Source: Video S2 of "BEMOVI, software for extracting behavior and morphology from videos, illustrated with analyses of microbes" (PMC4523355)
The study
The authors present an R and ImageJ package that finds moving individuals in a video, measures their shape and links their positions into trajectories. They try it on laboratory cultures of freshwater ciliates (single-celled protists) kept in bacterized medium that can also contain debris.

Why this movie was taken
It is an overlay for checking the software's output. A culture sample in a counting chamber (the methods use a Sedgewick Rafter cell) was filmed by dark-field stereomicroscopy, so ciliates appear white on black; there is no fluorescent marker. Circles and numbers are added by the software: each number is a trajectory ID, not a species. Segmentation compares frames a fixed time apart to pick out objects that moved; an interrupted trajectory restarts under a new number. Single panel, 125 frames; the methods give recording at 25 frames per second. No clock or scale bar is visible; the caption does not name the species or culture.

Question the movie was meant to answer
Which objects in the sample does the software pick out and follow, and how do the labels behave over time?

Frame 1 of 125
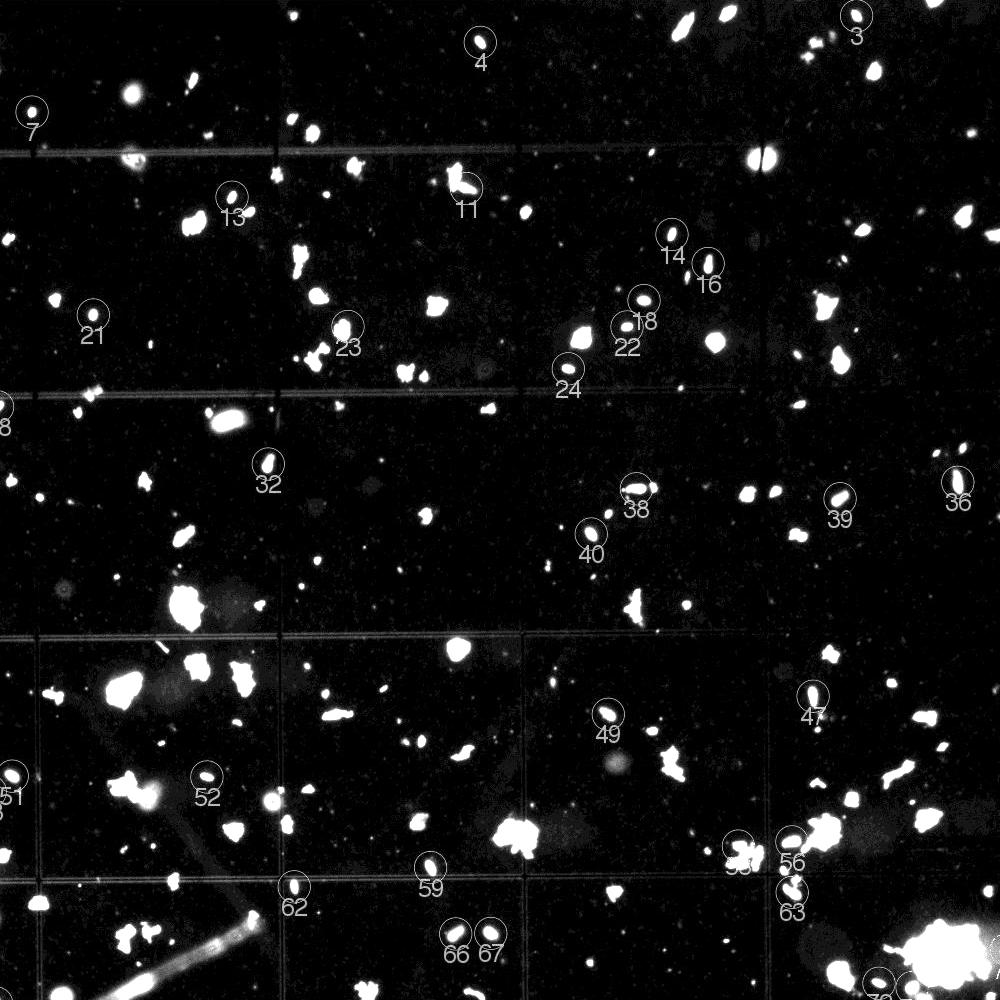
This is a small microbial food web: free-swimming ciliates in a shallow chamber of bacterized medium, among debris. In ciliates generally, coordinated waves of ciliary beating drive the cell along a helical path, and cilia around the mouth sweep bacteria into food vacuoles. Viscosity dominates at this scale, so a cell moves only while its cilia beat. A calcium influx can reverse the beat, making the cell back up and turn. Sustained, self-directed movement is therefore a useful sign of a living ciliate, and the software exploits it by selecting objects that change position between frames.

At the start, some thirty circled objects are scattered through the chamber. Most are ovals, but not all of one size: 4 and 40 are about 65 µm long, while 49, 66 and 67 are nearer 90 µm (taking the grid as 1 mm). Two kinds of ciliate are likely, and a companion overlay from the study codes this sample as two species. Long axes point in many directions, so there is no obvious shared heading. The unmarked material includes irregular clumps and a long fibre, probably debris, but also small rounded bodies that could be resting cells. Dark-field contrast comes from scattered light, so brightness alone cannot separate cells from debris. Labels 11, 23 and 63 sit on or against clumps; these could be ciliates browsing there or shifting debris. One frame cannot show swimming, so the coming displacements must test these identities.

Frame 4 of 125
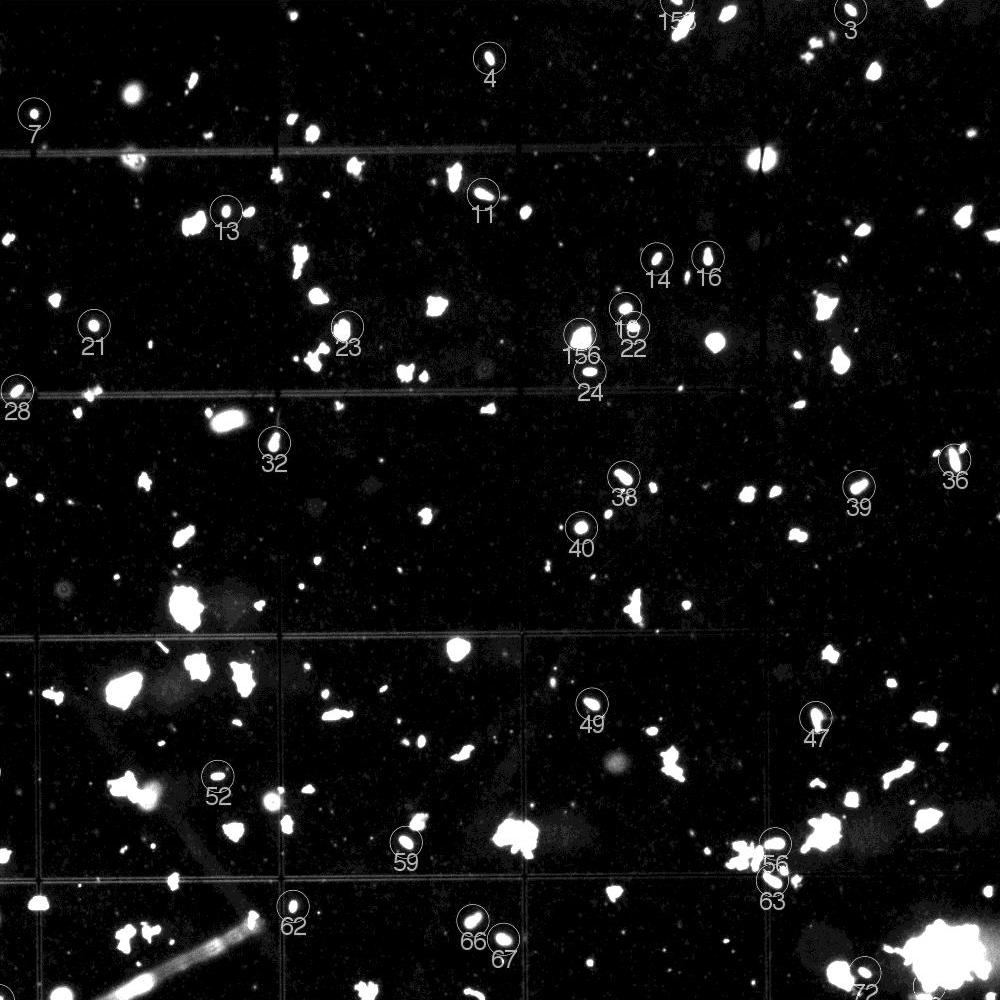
Most tracked ciliates are actively swimming, each under its own ciliary thrust. In 0.12 s, many advance roughly one body length, largely along their long axis (32, 36, 47, 49, 66), while the debris holds still. Neighbours such as 18 and 22 pass in opposite directions, so bulk flow cannot explain the motion. If the grid is the usual 1 mm ruling, many are doing about 0.7 mm/s.

Label 11 has pulled away from its clump and left it in place, and 63 has likewise moved off, so both are ciliates rather than shifting debris. Cells 7 and 16 advance only slowly; they may be slow or swimming partly toward or away from the lens. Cell 38 has swung its axis as it moves, and 40 has gone from oval to nearly round, probably tilting in depth as it turns.

Label 23 has not moved, and new label 156 marks a body already sitting there, so neither yet shows self-propulsion. Label 55 sat on a lobe of the ragged clump, which stays unchanged after the label goes; no cell is seen leaving, so it probably never marked a swimmer.

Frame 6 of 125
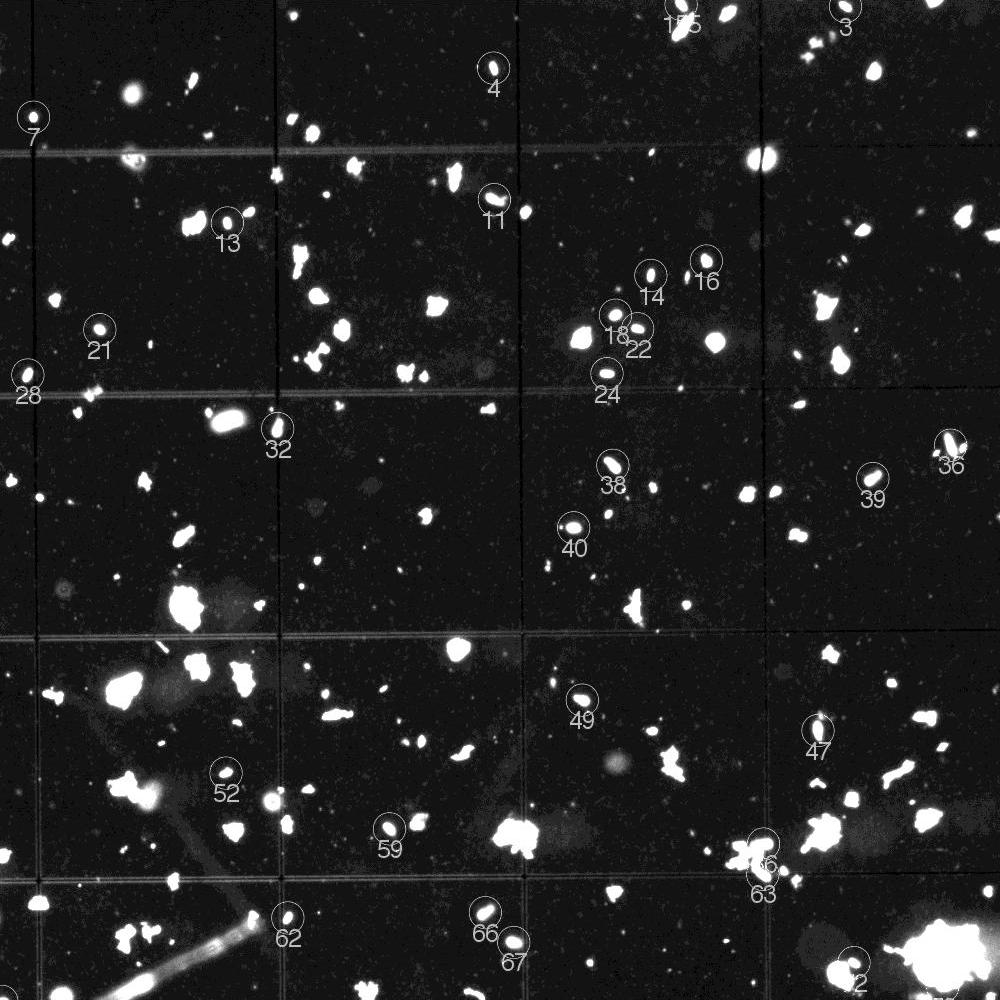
The ciliates keep swimming forward, and some steer without stopping. Cells 28 and 14 swing their long axes while still advancing, so they are turning gradually. That fits a helical path seen in projection or uneven ciliary thrust, rather than the back-up-and-turn of a full ciliary reversal. Cell 40 has become oval again as it advances, supporting the earlier reading that it had tilted in depth.

Cell 16 differs: it has stopped its slow climb and slipped back about 15 µm, and its axis has begun to tilt, so it may be starting a turn.

Speeds differ: 14, 24, 28 and 59 make about 0.9–1.1 mm/s on a 1 mm grid, while 7 still creeps. Cell 36 passes between two small particles without visibly shifting them, so they are probably stuck to the glass or at another depth.

Cells 56 and 63 converge on the ragged clump, and 72 reaches a rounded body; contact or feeding is unproven, since they may pass above or below. Bodies once labelled 23 and 156 remain in place unlabelled, favouring debris or resting cells, although a passing swimmer could have triggered either label.

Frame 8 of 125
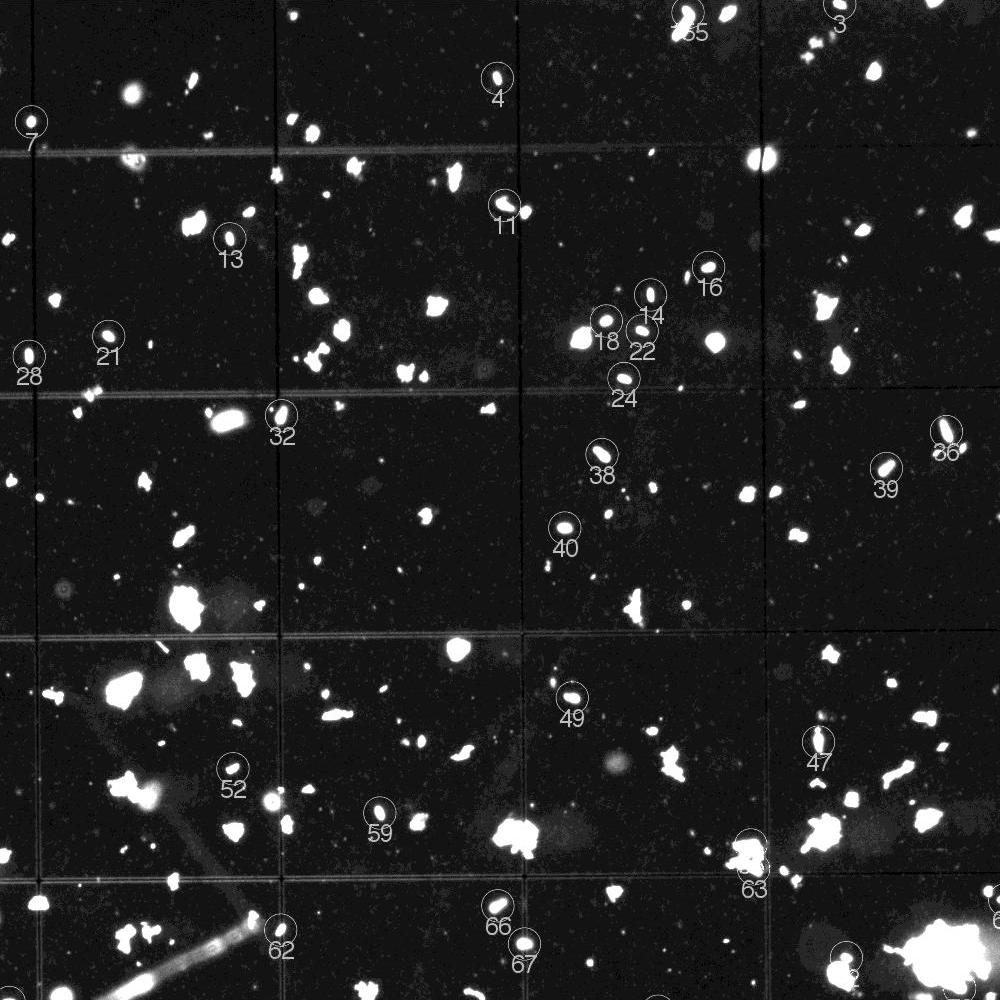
Cell 16 is now swinging round rather than creeping. Its axis turns about 80° within 0.08 s while its centre slips about 25 µm back along the line it had been climbing. Backing off while pivoting is what an avoiding reaction does: in Paramecium a calcium action potential reverses the cilia and the cell then turns (PMC9946239). A lopsided ciliary beat could also pivot it, and nothing visibly touches the cell, so the trigger is unknown.

The fast swimmers keep their pace: 14, 24, 28 and 59 again make about 0.9–1.0 mm/s on a 1 mm grid. Cells 24, 28 and 59 steer as they go, so their ciliary thrust is sustained through gentle turns. Cell 22 advances far less beside them, about 0.3 mm/s, showing that neighbours set their speed independently.

Cell 36 has cleared the two particles, which remain in place. Cells 56 and 63 now overlap the ragged clump, 11 nears a small body, and 18 nears a larger one. None has yet visibly stopped or backed away, so browsing and overlap at different depths both remain possible.

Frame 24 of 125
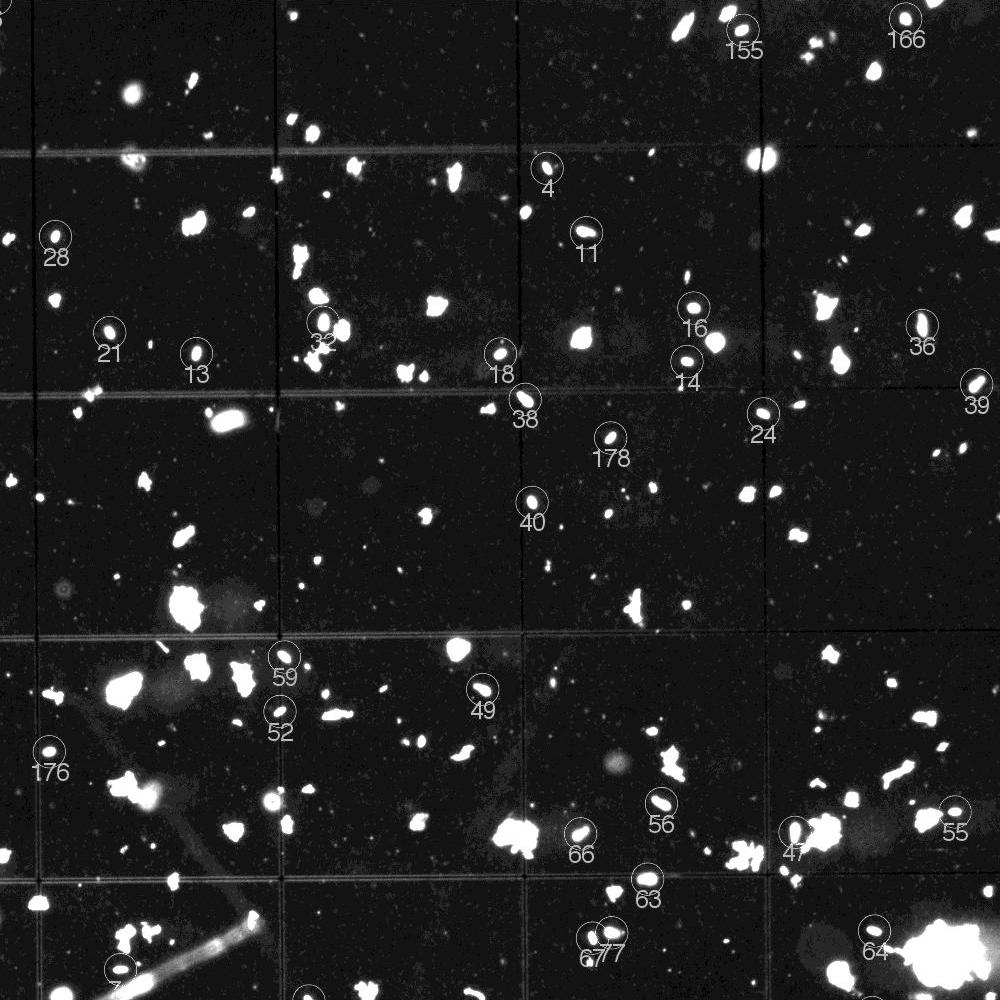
The ciliates keep cruising, and the apparent encounters with debris prove to be passages. Cell 18 crosses the large body beside it and leaves at unchanged pace; 11, 56 and 63 also clear their clumps, which stay in place. None of these lingers, which argues against browsing and suits overlap at different depths or glancing contact. Cell 59 is fastest, near 1.2 mm/s on a 1 mm grid.

Cell 21 doubles back: it advances about two body lengths, halts, then retraces its path while its axis swings smoothly through most of a half-turn. Cell 16 completes a similar about-face, runs back past its starting point, then slows, rounds up and edges sideways near the round body. No obstacle touches either as it turns, so brief ciliary reversals or strongly uneven beating probably arose spontaneously.

Cells 14 and 22 overlapped and separated, and the tracker probably swapped them. New label 178 carries on with the old 14's speed and downward heading, while "14" now creeps like 22. The apparent slowdown of 14 is therefore probably not behaviour. Likewise, large 67 and small 77 cross and leave with each other's numbers.

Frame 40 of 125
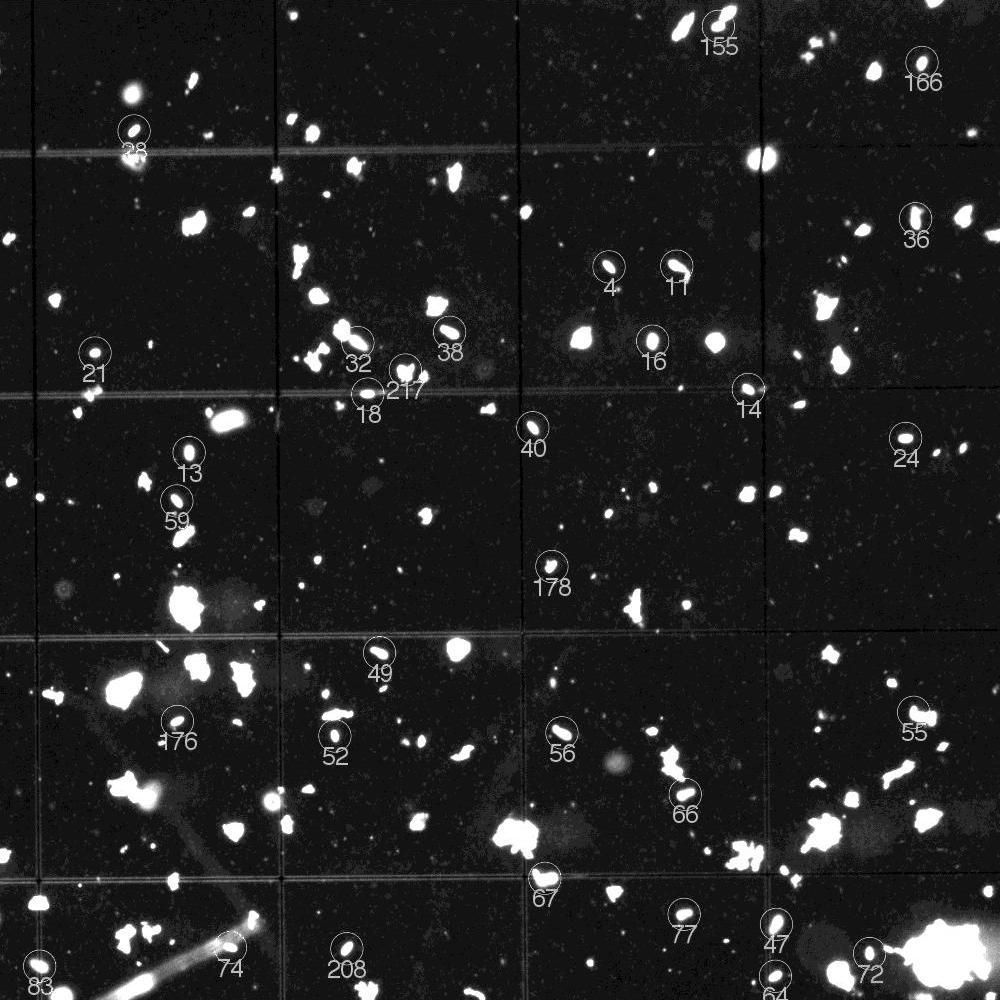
Most ciliates keep cruising, but a few are slowing and reorienting, some of them at debris. Cell 32 hardly advances for its first 0.2 s beside a clump, then crosses it and emerges with its axis swung from upright to oblique. Cell 52 slows at another clump and turns nearly a right angle. Contact may have altered their ciliary beat, though a spontaneous turn is possible and feeding remains unproven. Cell 18 crosses its clump and swims on, so debris does not always provoke this.

Cell 21 doubles back a second time: it halts, runs about 100 µm back down its own path as its axis swings round again, then pauses and creeps off sideways. Two about-faces in open water within half a second strengthen the case for spontaneous avoiding reactions, although which end leads is still unclear. Cell 155 also turns back on its path. Cell 16 completes its sideways turn and gains speed along a curve.

Labels 195, 196 and 217 appear on debris as swimmers approach or leave, supporting the passing-swimmer explanation for such labels. Cells 63 and 67 converge and overlap under one number, so losing 63 does not mean it stopped.

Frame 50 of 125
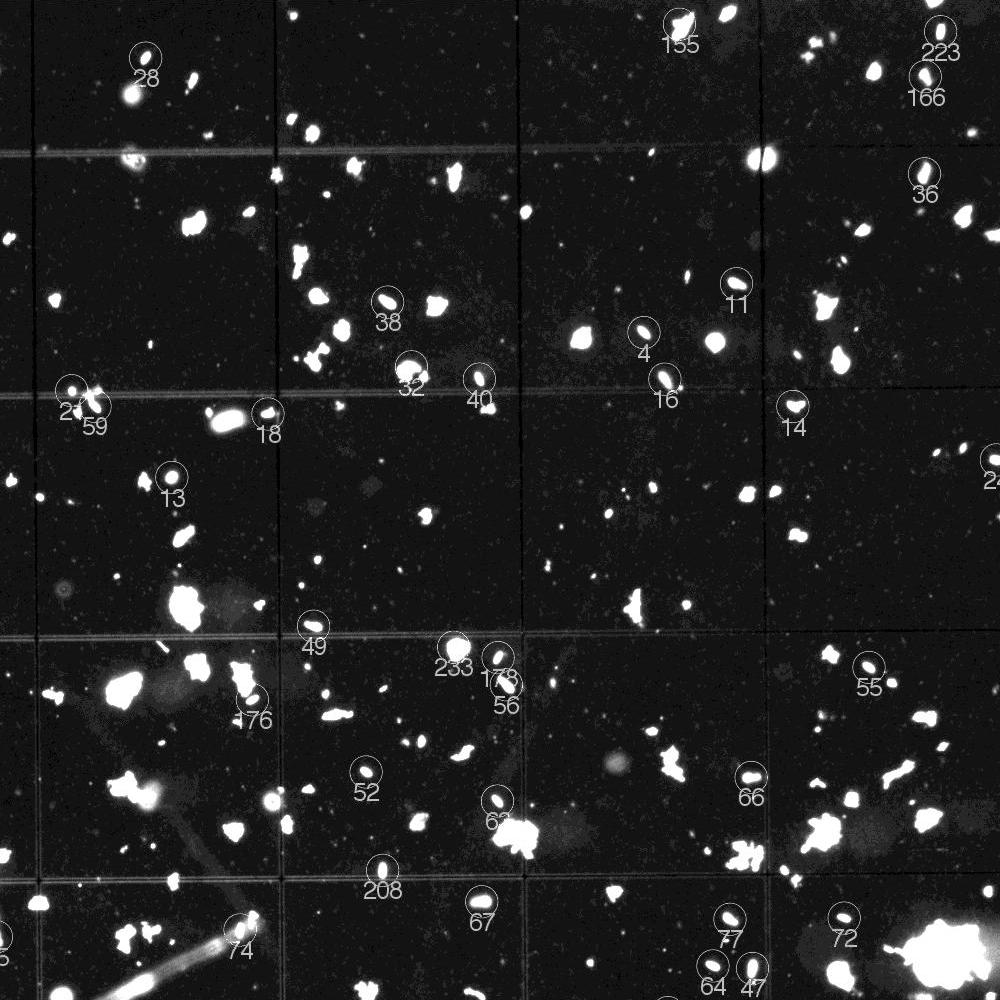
The ciliates keep swimming through the debris, and most steer without losing propulsion. Cell 59 curves around a clump at about 1.25 mm/s on a 1 mm grid, so this turn needs only an imbalance in ciliary thrust, not a stop or reversal. Cell 40 bends its path after crossing a particle, and 32 moves onto its next clump at steady pace. The overlapping cells 63 and 67 separate, but the numbers have changed owners: the large cell that arrived as 63 leaves as 67, and the small one turns upward as 63 and crosses a large clump. Cell 55 leaves its own clump. Debris is thus mostly passed, not grazed.

Some cells are slower. Cell 13 brakes from about 0.7 mm/s almost to a halt in open water as its axis swings. Cells 74, beside the fibre, and 166 gain only about a body length while their axes swing, probably reorienting. Cell 21 creeps along a curve without doubling back again, and 52 curves away from its clump.

Cells 178 and 56 have converged without visibly slowing. Label 233 marks a fixed body that 178 approached but did not touch, so direct overlap cannot explain every such label.

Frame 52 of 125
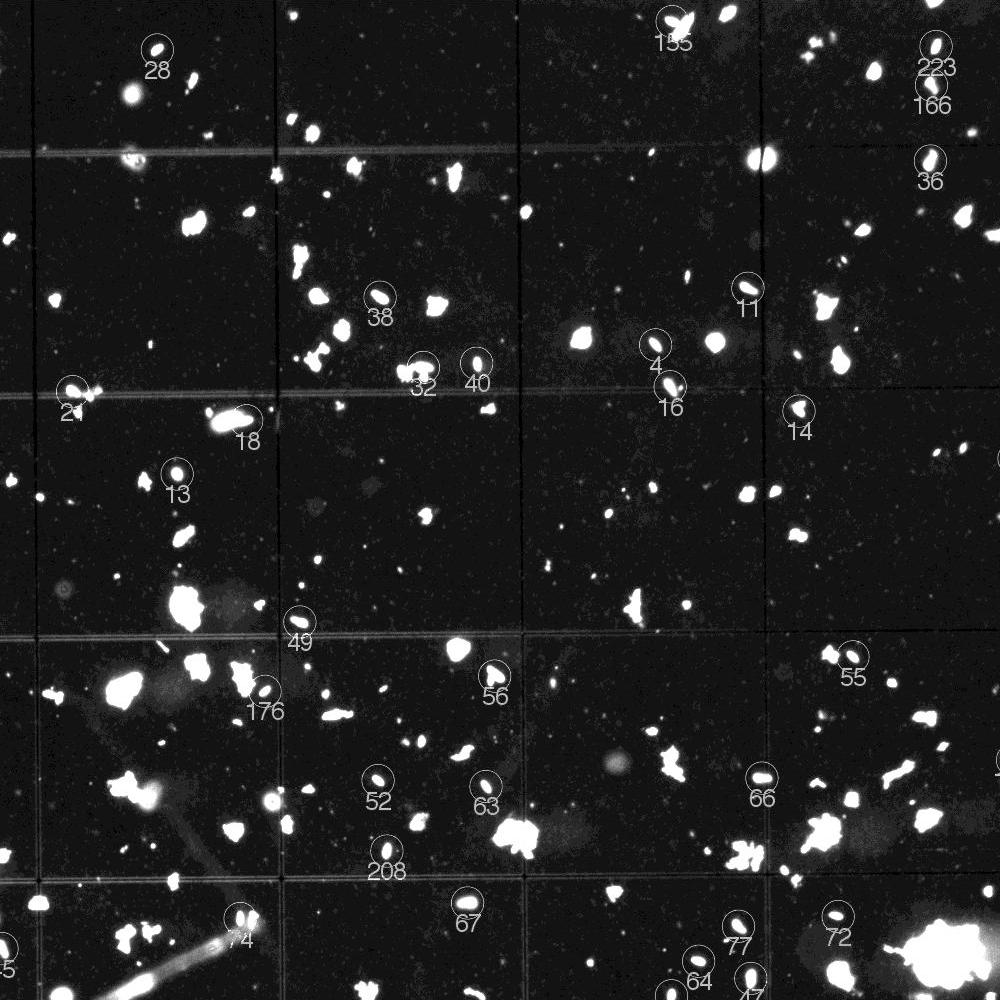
The ciliates keep swimming under steady thrust, and close passes between cells do not visibly stop them. Cell 59 loses its label as it runs onto slow cell 21: two bodies become one, and the larger oval now numbered 21 probably contains both. The apparent change in 21 is therefore not a new turn or growth. Cells 178 and 56 also meet, first as one elongated body and then as a V-shaped one with two axes still distinguishable. The brief contact looks like crossing, possibly at different depths, with no sign of pairing.

Cell 52, which had slowed and turned at a clump, now swims straight along its axis at about 0.8 mm/s on a 1 mm grid, so the slowdown was temporary. Cells 63 and 176 leave their clumps and 18 runs onto a large body without losing pace, while 155 emerges from its own. Cell 13 has begun to double back: from its halt it moves about 30 µm back along its approach while its axis swings some 75°, like a brief avoiding reaction, with no obstacle touching it. Label 233 disappears while its body stays, consistent with a false pick-up.

